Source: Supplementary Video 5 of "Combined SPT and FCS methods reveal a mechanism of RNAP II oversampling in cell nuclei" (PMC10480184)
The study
The authors combine single-particle tracking and fluorescence correlation spectroscopy, calibrated with fluorescent beads, to measure how RPB1, the catalytic subunit of RNA polymerase II, moves in living human U2OS osteosarcoma cells.

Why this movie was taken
It is part of a separate experiment on where RPB1 is detected across a whole nucleus. Cells stably express amanitin-resistant RPB1 fused to a Halo tag, labelled with the dye JF549 at 10 nM, a higher dose than for their tracking. No drug treatment is mentioned. Imaging was in HILO (inclined light sheet) mode at 37 °C. The text describes this video as the detections summed over time, so a spot marks computed localisations rather than raw fluorescence; companion videos give raw data and tracking. Single panel; the black-red-yellow-white colours probably show increasing signal, but the scale is not stated. The acquisition lasted 10 s; the tracking set-up ran at 10 ms per frame. The file repeats many frames, so its real time per frame is unsure. No clock or scale bar.

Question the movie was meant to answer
How are RPB1 detections distributed over the nucleus as they are added up over time?

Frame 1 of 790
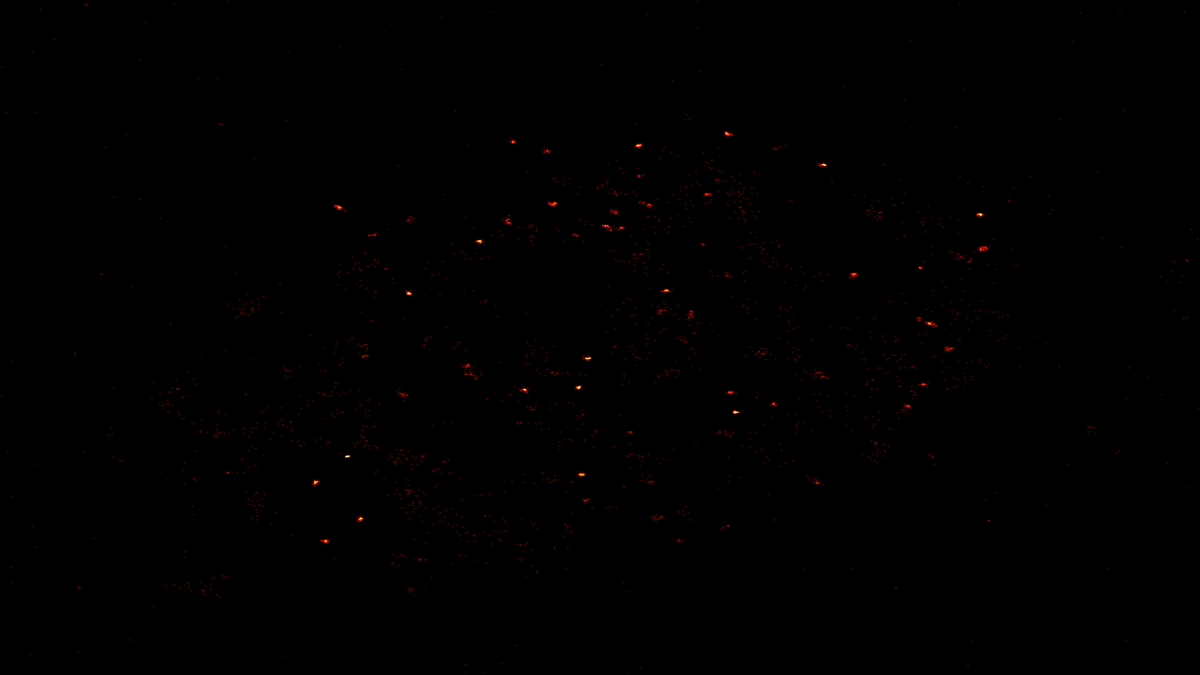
RPB1 is the catalytic core of RNA polymerase II, the enzyme that transcribes protein-coding genes in this U2OS nucleus. From other work, a polymerase alternates between diffusing through the nucleoplasm, binding chromatin briefly while it searches or assembles at promoters, and staying engaged for longer than a minute while it elongates RNA [PMC10442225]. The Halo-tagged RPB1 resists amanitin and carries JF549, so single molecules can be localised; summing those positions will test whether polymerase visits the nucleus evenly or favours some regions.

The map is still sparse, but RPB1 already shows two patterns. Some molecules have been localised repeatedly within tiny areas, giving compact, intense spots, as expected for polymerase held on chromatin. Others leave loose clouds or strings of single localisations, probably molecules diffusing between frames. So many points suggest that this first frame already sums several camera exposures. A compact spot could also be several polymerases at one site, or one dye detected many times, so it is not proof of a cluster.

Detections concentrate in a broad area that is probably the nucleus. This display stretches it sideways by about 1.6 times, so the real nucleus is only slightly oval. Few detections lie outside, perhaps false detections, free dye or cytoplasmic RPB1. Empty patches within could be nucleoli, where RNA polymerase I works, but undersampling explains them equally well for now.

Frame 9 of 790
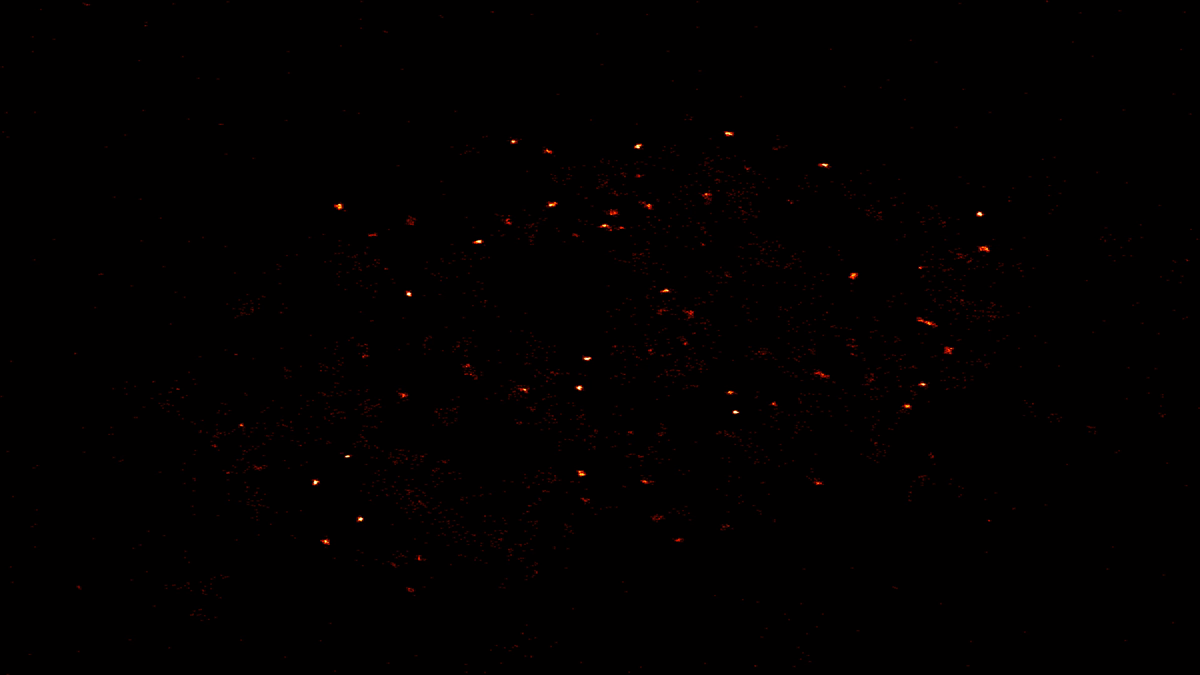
Mobile RPB1 is probably adding most of the new positions to the map, while a smaller population stays put. Scattered localisations have multiplied through the central nucleoplasm and toward one end of the nucleus, filling space between earlier clouds, as expected if polymerases diffuse between detections. The compact spots keep their places, and nearly all of them have intensified. Because a summed map never loses old positions, only that gain shows renewed detection there; it fits RPB1 held on chromatin, in promoter complexes or elongating, though one long-lived dye would look the same. Few new compact spots have appeared, but a focus needs repeated detections to build, so this short interval says little about how often RPB1 starts a long stop.

A rounded region inside the nucleus stays almost empty while detections thicken around it, and other gaps persist too. This makes chance undersampling less likely for the rounded gap and strengthens the nucleolus reading, but without a nucleolar marker it remains a guess.

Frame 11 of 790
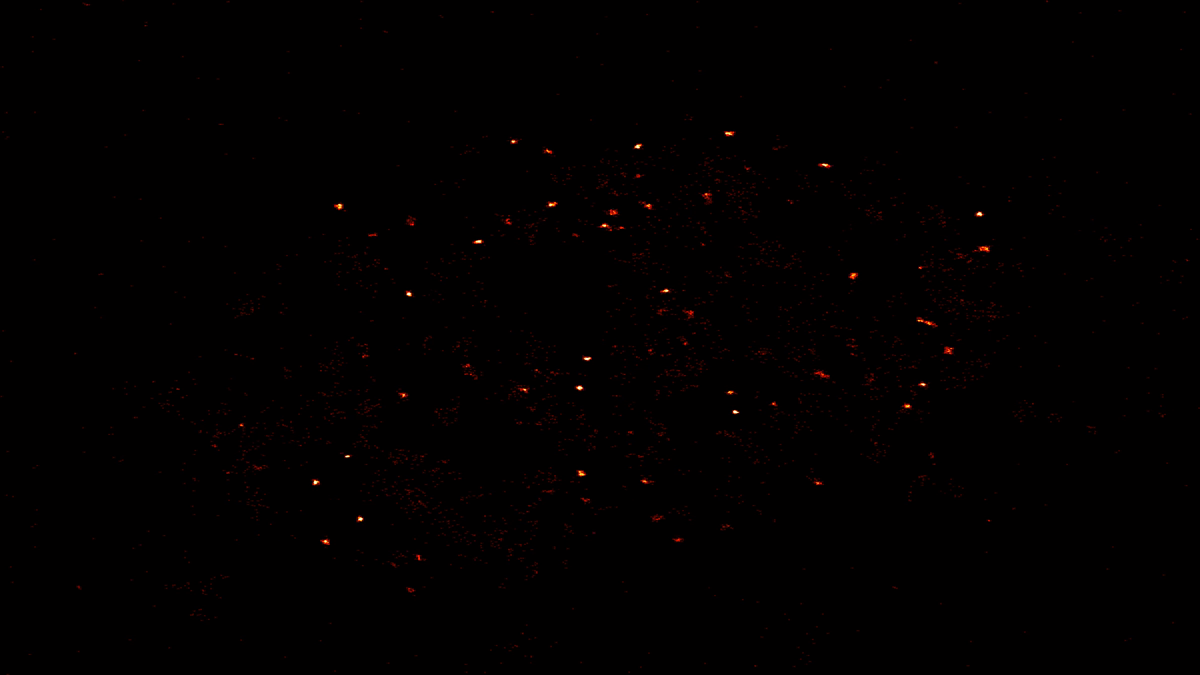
RPB1 behaves much as before over this short step: the compact spots hold their places, no clearly new one forms, and both scattered positions and existing sites go on gaining at about the earlier pace. The renewed detection at existing sites is what is expected if some polymerases stay bound to chromatin throughout.

The held molecules are not all confined alike. Some sites remain tight points, while others are looser patches, and one near the far end of the nucleus is a short, slanted streak. It now gains at its inner end while the outer end has stopped gaining, so detection is moving along the streak. Drift of the whole nucleus or stage should have stretched neighbouring sites the same way, and they are not. The streak is therefore probably RPB1 carried by a locally moving piece of chromatin, or a polymerase shifting to a second site nearby. Polymerase sliding along DNA is unlikely to explain it, since elongation covers only tens of base pairs per second. The looser patches could be constrained motion or less precise localisation of dim, out-of-focus molecules.

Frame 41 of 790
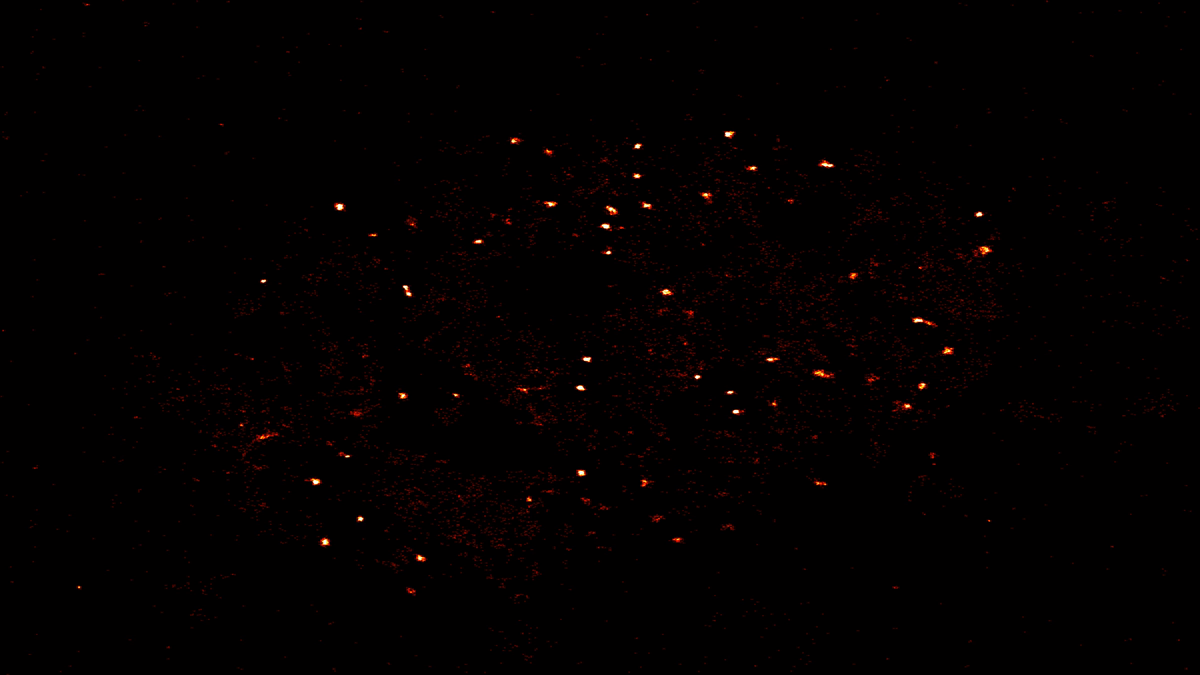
RPB1 is being captured at new sites, one after another. Several compact spots have appeared where the map held little or nothing, including one at the edge of the rounded empty region and one close beside an older spot. Their staggered onsets suggest independent binding by single polymerases rather than a coordinated burst. Dark dyes recovering on already-bound RPB1, or molecules entering the light sheet, would look the same.

Most older sites keep gaining detections, but a few have stalled, probably because RPB1 left or its dye bleached. The slanted streak gained only at its inner end while its outer end stayed unchanged. Detections there continued at a constant overall pace while their centre shifted inward and then stayed, which fits one molecule that moved locally and settled better than a second one binding.

Mobile RPB1 meanwhile fills in the nucleoplasm. The rounded gap persists, and another gap, toward the lower side of the nucleus, now stands out against denser surroundings. Both could be nucleoli.

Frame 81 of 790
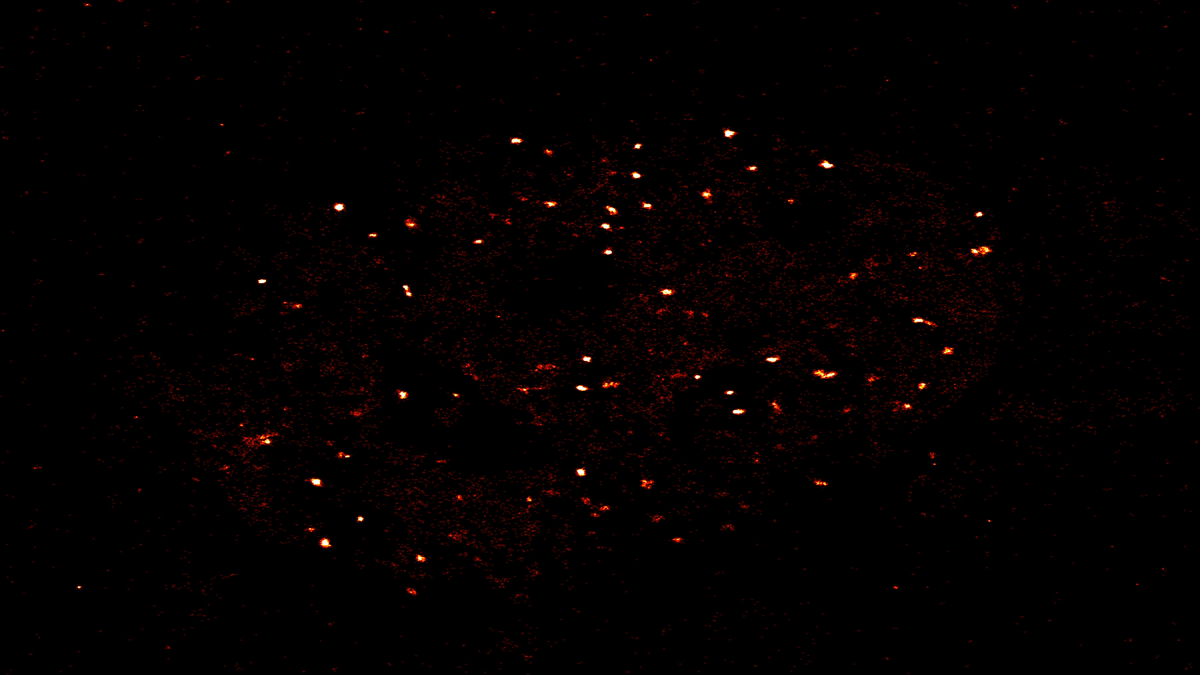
Mobile RPB1 has now sampled enough of the nucleoplasm to reveal the nuclear boundary. Along the far side and the lower opposite edge, scattered detections end at a smooth curve, as expected for molecules roaming freely but retained by the nuclear envelope. The thin haze outside could be cytoplasmic RPB1 or false detections.

RPB1 also keeps appearing at new held sites at staggered times. A focus near the nuclear centre starts as one point, brightens, then extends sideways; another appears within the diffuse patch near one end. At the opposite rim, a single site has become a close pair. Neighbouring spots barely shift, so these probably reflect local chromatin motion or a second molecule binding nearby, though split localisations of one dye are possible.

The two large gaps persist as their surroundings fill, and a third, near the upper edge, is now as sparse. All three hold less than about a quarter of the signal in nearby nucleoplasm, further supporting nucleoli, which exclude polymerase II in other cells [PMC10442225]. Smaller voids are emerging too, perhaps dense heterochromatin, or just undersampling. Most older sites hold position, consistent with chromatin-bound polymerase.

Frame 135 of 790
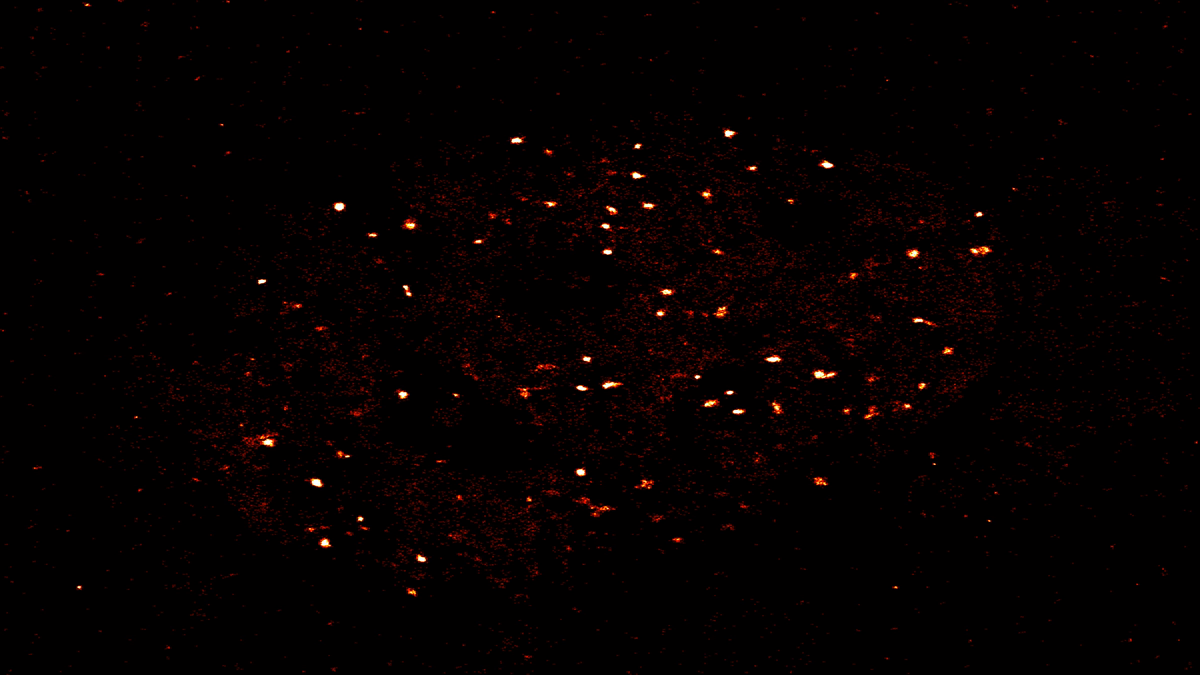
RPB1 continues to settle at separate sites, and these stops differ in length and tightness. Beside an older pair of foci, a faint patch appears early, becomes a bright spot, and goes on gaining steadily to the end of the interval, as one continuously held polymerase would. A point near the nuclear centre starts later and is still brightening, as does a site toward the far rim that built up from a few scattered detections. Another focus appears but soon stalls, as expected from brief binding, although bleaching would look the same.

Two new sites grow as ragged patches instead of points, one close to the new central focus and one near the lower far edge. Their immediate neighbours stay compact, so whole-nucleus drift is unlikely; RPB1 on mobile chromatin or several nearby visits would fit better.

Mobile RPB1 keeps filling the nucleoplasm, so the third rounded void, near the upper edge, stands out more strongly as a possible nucleolus. One small focus lies at its margin. All three gaps remain, which makes undersampling still less likely.

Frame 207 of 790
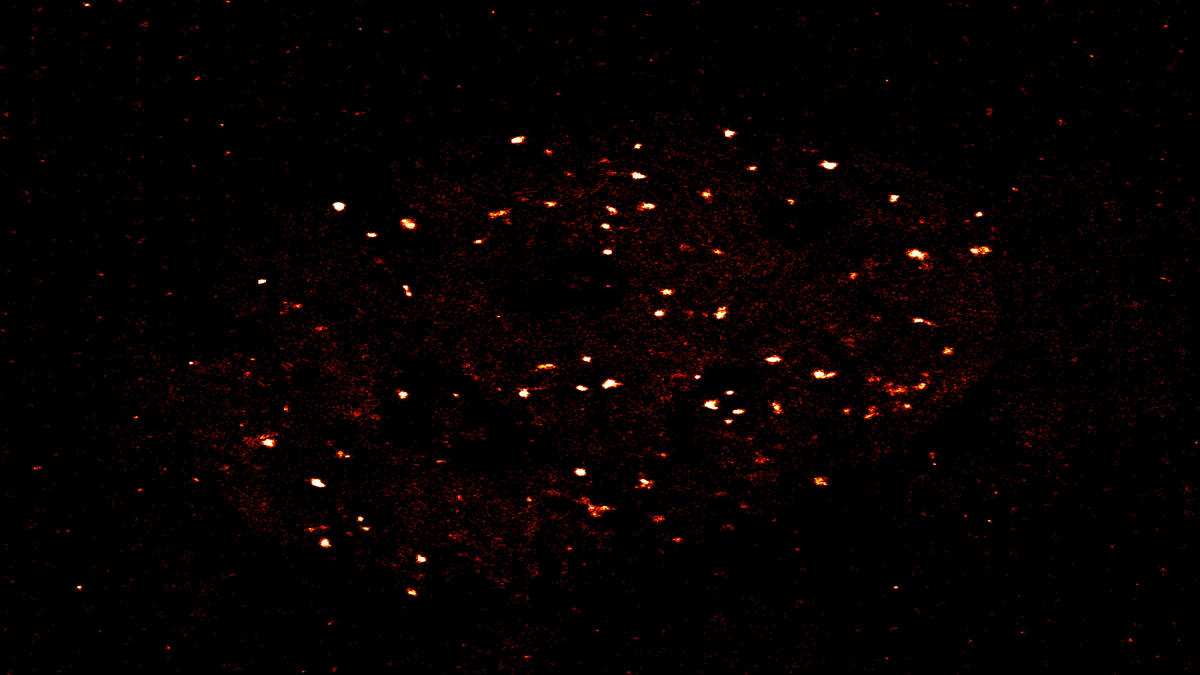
RPB1 now shows a kind of behaviour between free roaming and firm capture. Near the lower far rim, scattered detections build step by step into a ragged chain spanning the space between older foci, which themselves barely move. Nuclear drift therefore cannot explain it. The chain as a whole gains at the same steady pace as a single compact focus, without gaps or surges, so it is probably one polymerase moving slowly in a confined space or riding on mobile chromatin; several separate visits would be expected to leave pauses or overlaps. A bright focus further up that rim also gains a short tail.

Elsewhere, RPB1 is still captured singly. A point appears outside the third void and brightens to near the end of the interval, while another joins a close group of foci beside a small dark pocket only late. A loose patch left of centre condenses into a bright focus, as expected if RPB1 became more tightly held there.

Many older sites gain little, consistent with release or bleaching. The three large voids stay sparse as mobile RPB1 fills around them, still consistent with nucleoli. A faint loose patch appears briefly inside the lower void and then stops, so polymerase may enter it occasionally, or lie above or below it.

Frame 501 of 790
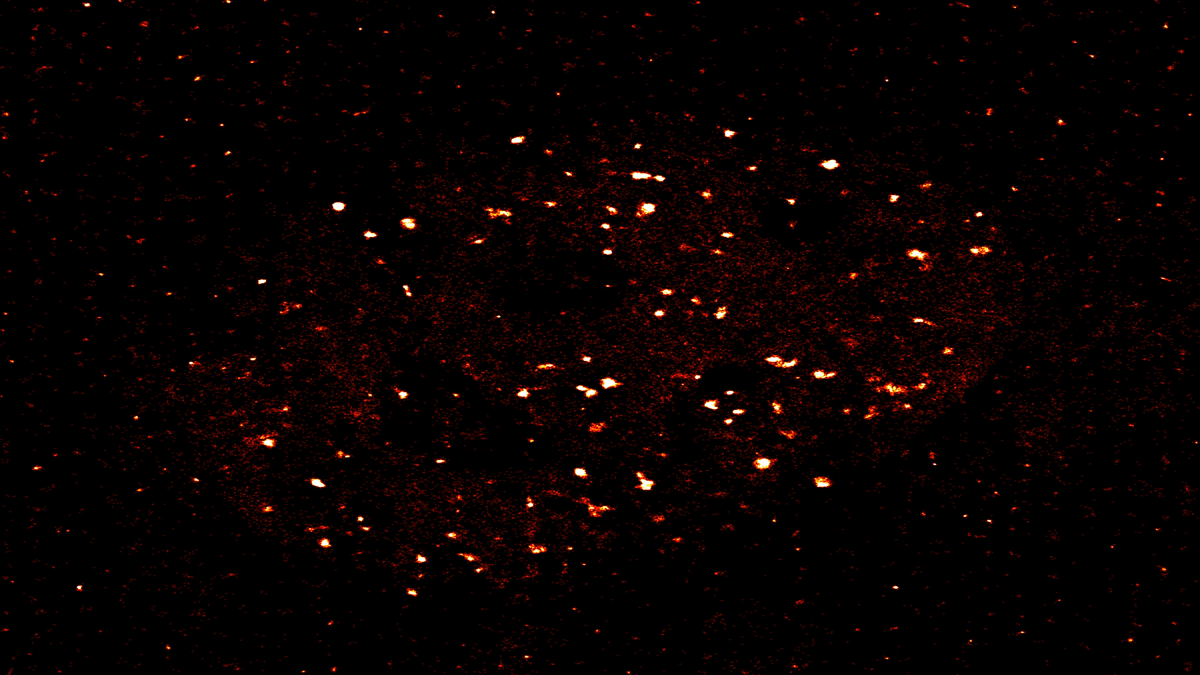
RPB1 keeps being captured one site at a time, and the new stops differ in how long they last. Below the small dark pocket, a faint patch condenses to a point early on, then brightens and broadens through most of the interval, as expected for polymerase held on slightly mobile chromatin. A site between the upper-right void and the centre brightens quickly, then stalls, consistent with release or bleaching. Others start only later, including a companion to an upper focus and sites near the lower edge.

RPB1 also returns to, or persists at, older places: one upper focus strengthens mainly toward the middle of the interval, while a focus above the dark pocket gains a ragged tail only near the end. That focus had gained almost nothing before the tail began, so a second binding event, or a dark dye recovering, is likelier than drift or one continuously visible molecule moving.

Mobile RPB1 fades sooner than these held sites. By about frame 400, new scattered detections in the nucleoplasm come hardly faster than those outside the nucleus, where fixed points accumulate at a steady rate. Dye bleaching would do this while the false-detection background continues, so some isolated nuclear points are probably false too. The large voids remain sparse, still fitting nucleoli.

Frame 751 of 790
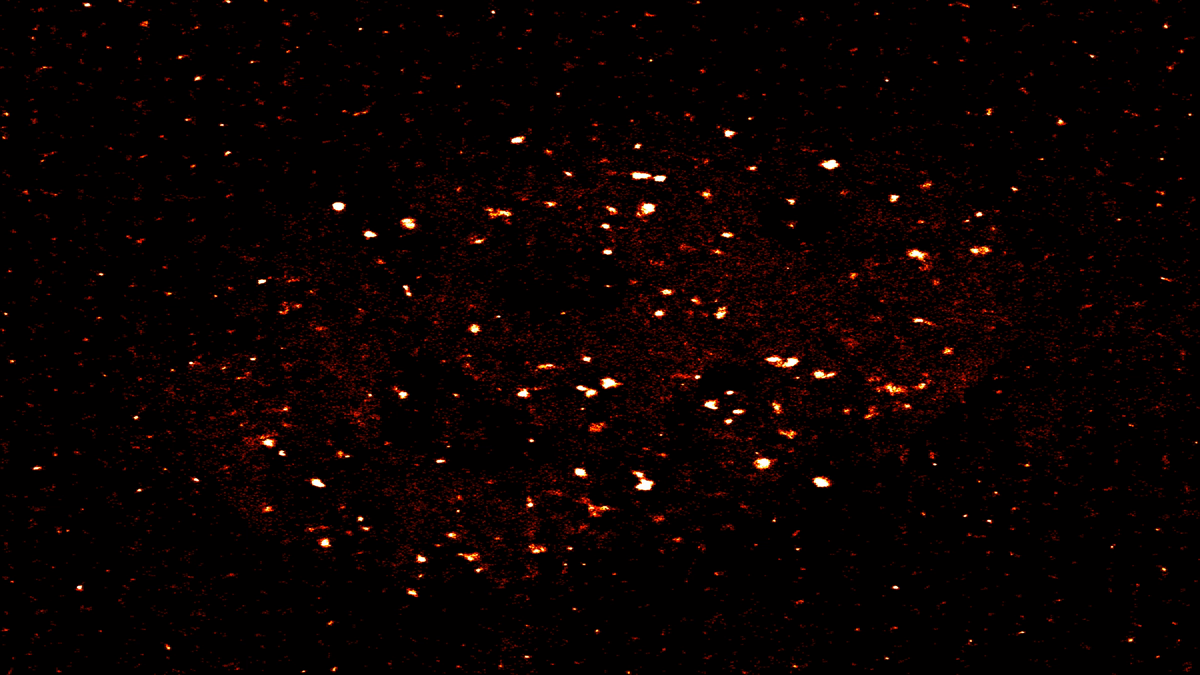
RPB1 is still being held at a few new sites, but captures are now rare. Between the two largest voids, a focus is absent at first, appears about a fifth of the way through, gains at a steady rate and then stops abruptly before the middle. That is what one polymerase binding chromatin and then leaving would produce, although bleaching, or dye switching on already-bound RPB1, would look the same. Near the left end of the nucleus, a point appears beside an older focus early and soon stops gaining, while another starts only just before this frame.

RPB1 also remains at, or returns to, a few established sites. A focus near the lower right edge keeps gaining in bouts until near the end, and one below the nuclear centre broadens on and off throughout.

Most other foci keep their places without obvious gain, and none dims, as expected for a sum. Scattered detections in the nucleoplasm now accumulate no faster than those outside, so mobile RPB1 is no longer measurable. If binding alone had become rarer, free RPB1 should still be seen; loss of both free and held molecules points to exhausted dyes, probably by bleaching. The voids remain sparse, but so little mobile RPB1 is now detected that this adds no new evidence.

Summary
RPB1, the catalytic core of RNA polymerase II, alternates between diffusing through the nucleoplasm and stopping on chromatin, where it assembles at promoters or elongates RNA (known from other work). Here, frame 1 already showed compact foci beside scattered detections, and through frame 11 RPB1 mostly revisited those sites while mobile molecules reached new places. New foci then appeared one by one, as expected from independent captures. Mobile RPB1 filled the nucleoplasm, so that by frame 81 its smooth boundary, probably the nuclear envelope, showed along part of the edge, and three large voids stood out. Between frames 135 and 207, a ragged chain built up near the lower far rim, suggesting one molecule moving in a confined space. Detections inside the nucleus slowed throughout: by about frame 400 scattered ones came hardly faster than outside, and by frame 751 new foci were rare. Because free and held RPB1 both faded while the background outside stayed constant, dye loss explains this better than rarer binding. Most early foci kept their positions. The acquisition lasted 10 s, but the uncertain real time per file frame prevents measured residence times.

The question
RPB1 detections are unevenly distributed. A diffuse population spreads through most of the nucleoplasm, compact foci are scattered across it, and three large regions plus smaller pockets remain sparse. The movie answers the question partly. Frame 1 is too sparse to separate real gaps from chance; by frame 81 the three voids hold less than about a quarter of the signal of nearby nucleoplasm, and they persist. The map is weighted toward the early part of the acquisition, before the dyes faded. It cannot show how many polymerases form a focus, whether they are transcribing or what fills the gaps. Fixed points accumulate steadily outside the nucleus, so late isolated nuclear points may be false, and the brightest foci saturate the display. One nucleus is shown.

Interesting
First, many foci gain at a similar steady pace and then stop abruptly, as expected from one molecule localised once per exposure until it leaves or bleaches. Single polymerases are therefore likely at these sites, although two overlapping dyes could be merged into one localisation. Counting bleaching steps in the raw intensity would test this.

Second, mobile RPB1 disappears from the map before held RPB1 does. Perhaps diffusing molecules sweep through the light sheet and bleach as a shared pool, while late foci come from molecules newly entering it; fast, dim molecules may also simply be missed. My confidence is low. Repeating the acquisition with lower or intermittent laser exposure would separate these. Neither the void margins nor the small dark pocket right of centre gathers more strong foci than chance would in this nucleus, so binding preferences there need a nucleolar or speckle marker and more cells.

Third, the ragged chain near the far rim grew at the pace of a single focus while neighbouring foci stayed put, and the slanted streak behaved similarly as its detections shifted inward and settled. Local movement of one molecule is fairly likely in both; mobile chromatin and confined RPB1 remain possible carriers. Raw tracks would confirm the single molecule, and simultaneous tracking of labelled histone would test whether chromatin carried it.

